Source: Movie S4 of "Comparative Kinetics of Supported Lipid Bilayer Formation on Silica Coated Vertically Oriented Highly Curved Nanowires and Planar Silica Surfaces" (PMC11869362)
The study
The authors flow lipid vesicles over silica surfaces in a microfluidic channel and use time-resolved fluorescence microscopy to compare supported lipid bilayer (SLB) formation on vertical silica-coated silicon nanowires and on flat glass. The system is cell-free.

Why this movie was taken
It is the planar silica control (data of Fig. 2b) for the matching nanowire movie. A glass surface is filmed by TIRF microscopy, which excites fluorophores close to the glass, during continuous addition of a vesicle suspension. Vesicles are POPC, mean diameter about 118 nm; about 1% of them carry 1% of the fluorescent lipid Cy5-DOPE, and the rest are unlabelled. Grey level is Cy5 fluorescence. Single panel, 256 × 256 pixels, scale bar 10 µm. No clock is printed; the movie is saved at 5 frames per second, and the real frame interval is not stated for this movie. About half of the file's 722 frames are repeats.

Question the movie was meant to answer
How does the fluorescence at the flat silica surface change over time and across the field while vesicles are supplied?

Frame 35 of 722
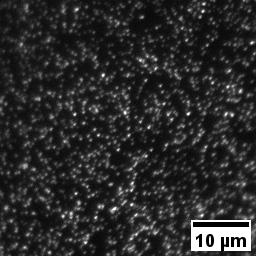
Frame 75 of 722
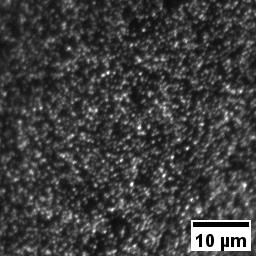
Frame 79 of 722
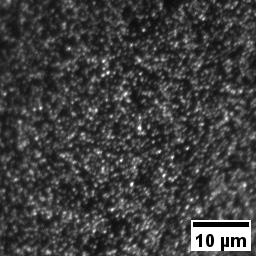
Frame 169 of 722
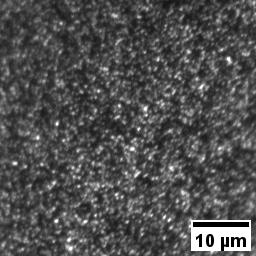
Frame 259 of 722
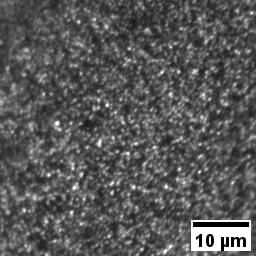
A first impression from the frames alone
Cy5 fades faster in single adsorbed vesicles than in the bilayer that replaces them. My notes put tracer fading at about half in some 30 frames. After conversion the membrane loses only about a tenth (upper left) to a fifth (lower right) in 30 frames. If both losses were plain bleaching under the same TIRF light, dye flattened closer to the glass should fade at least as fast. Possible explanations: tracers also lose dye by lipid transfer or hemifusion into dark neighbours, unbleached lipid diffuses into the membrane from outside the illuminated area, or late vesicles donate dye. Transfer to neighbours would also help explain why the signal between spots rises while the spots fade. Selecting bright spots and subtracting a rising background could exaggerate tracer fading, so the mismatch is a lead, not a result.

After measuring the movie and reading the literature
Vesicle dye fades faster than membrane dye
On flat glass, fluorescence of individual stuck vesicles fades about four times faster than that of the membrane they turn into; spreading of dye into neighbouring vesicles is not seen, and refilling of the membrane with fresh dye, perhaps together with slower bleaching there, is the likely but untested cause.

The mismatch is real in this movie: in 12 of 12 matched blocks the membrane fades more slowly than tracers, by a median factor of 3.84. The 9,083 landed tracers lose 40% in 30 frames and half in about 42; the membrane loses 7-18% in 30 frames. An offset-free measure gives a somewhat faster membrane decay (185-200 frames), so the factor may be nearer three.

Cause is not tested here. Supply could not be stopped nor laser dose varied, and models with and without lateral inflow fit this movie equally well. What follows is inference from comparison.

Transfer of dye to neighbouring vesicles is poorly supported. Discs from 0.27 to 1.4 um give the same decay, and seven successive landing epochs show no trend to faster fading as the surface fills. The barest surface (frames 19-35) does fade slightly more slowly at first, which is weakly in favour of transfer. In Movie S8, without labelled supply, whole-field fluorescence still falls. Ordinary bleaching, the authors' reading, suffices for tracers.

The membrane is mobile (1.45 um2/s), unevenly lit, and surrounded by vesicles that were less exposed. A model predicts about four times more unbleached dye outside the lit window at conversion. Movie S2, listed as the same bilayer rinsed free of vesicles, fades faster (tau 107-182 centrally), as expected if supply and a rich reservoir slow the decay here. Membrane fading follows the illumination map (r = 0.92), tracer fading hardly does (r = 0.25).

Replenishment is not the whole story. Equal bleaching in vesicle and bilayer fits worse in S4 and badly in S2; both prefer an intrinsic bilayer tau near 95-105, against 62 for tracers. That would leave a real 1.5-1.7-fold protection, with replenishment supplying the remaining 2.3-2.5-fold. Against it, S8 vesicles fade with tau 75-90, its bilayer is compatible with equal rates, and the authors describe its mean as one exponential. The illumination map is borrowed from S2, assumed central, and agrees only moderately with landing brightness (r = 0.75).

The paper plots both decays separately (Figs 2d, 3c, S4d), attributes both to bleaching, and invokes mobile lipids for slower nanowire fading only. Eight searches found no report of the planar comparison. Diffusive refill is a known effect, so this is a new case of a known kind. Practical lesson: the membrane's decline is not a safe bleaching correction for vesicles.

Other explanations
A. Dye transfer or hemifusion into dark neighbours: 5-7%. For: signal between spots rises; the barest-surface tracers fade slightly more slowly over the first 20 frames. Against: no halo out to 1.4 um; seven later epochs show no trend to faster fading with coverage; whole-field loss in S8 without supply; stepwise single-spot losses in Fig. 4b. Transfer spreading beyond 1.4 um was not tested directly.
B. Genuinely slower bleaching in the bilayer (dye diluted, other orientation or environment): about 45% as a contributor, 25-30% as the main part. For: S2 and S4 fits both give 95-110 against tracer 62. Against: S8 vesicles 75-90 and its bilayer compatible with equal rates; bright and dim tracers bleach alike above 35 grey, though brightness does not measure dye density.
C. Late labelled supply: probable contributor. For: S2 without supply fades faster. Against as sole cause: full pre-front flux would brighten the membrane in the model. Direct landing counts failed: new and lost bright spots balance (43 and 43 at frame 629). New spots fall to 0.52-0.57 of peak in one kept step, against 0.95-0.97 pre-front, fitting rupture, departure or chance dye clusters.
D. Selection and background artefact: rejected as main cause by random positions and disc-size test; it may explain the reader's exaggeration.
E. Illumination change between stages: unlikely; only single-frame flashes seen.

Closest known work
Nearest: PMC11869362 (source, opened): both decays plotted and transient illumination of mobile lipid invoked for nanowires. Left as new: the matched planar comparison (12 of 12 blocks) and the evidence against local dye transfer. PMC6271172 (opened, passages): membrane-probe bleach rates differ by location, attributed to self-quenching and oxygen; in cells, not vesicle-to-bilayer conversion. PMC11427787 and PMC9986866 (opened, passages): concentration quenching of lipid dyes in supported bilayers, not bleaching rate against density in the passages read. PMC3247740 (search result only, not opened): FRAP review. Eight searches found no report of this comparison.

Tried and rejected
Post-front tracer curves: dye fluctuations dominate (3,370 detections, 768 persisting). Post-front landing counts: inconclusive. S8 mean fits depend on an unknown offset; bilayer correlation tau is 89 over frames 165-215 but 148-172 later, and 60-81 with a free plateau. S8 early spots: only 9 unsaturated; 8% of pixels saturated at the start, which lengthens its apparent vesicle tau. S6: hole level too high for a clean dark. Central-crop assumption for the illumination map: landing amplitudes agree moderately (r = 0.75). Real sampling of 2 s cannot change the comparison inside S4 but would alter dose comparison with S2/S8; similar S4 and S8 vesicle tau per file second argues against it (inference). Correction on checking: an earlier draft called S2 and S4 different sessions and counted nine searches; the SI lists S2 as the same bilayer, and there were eight.

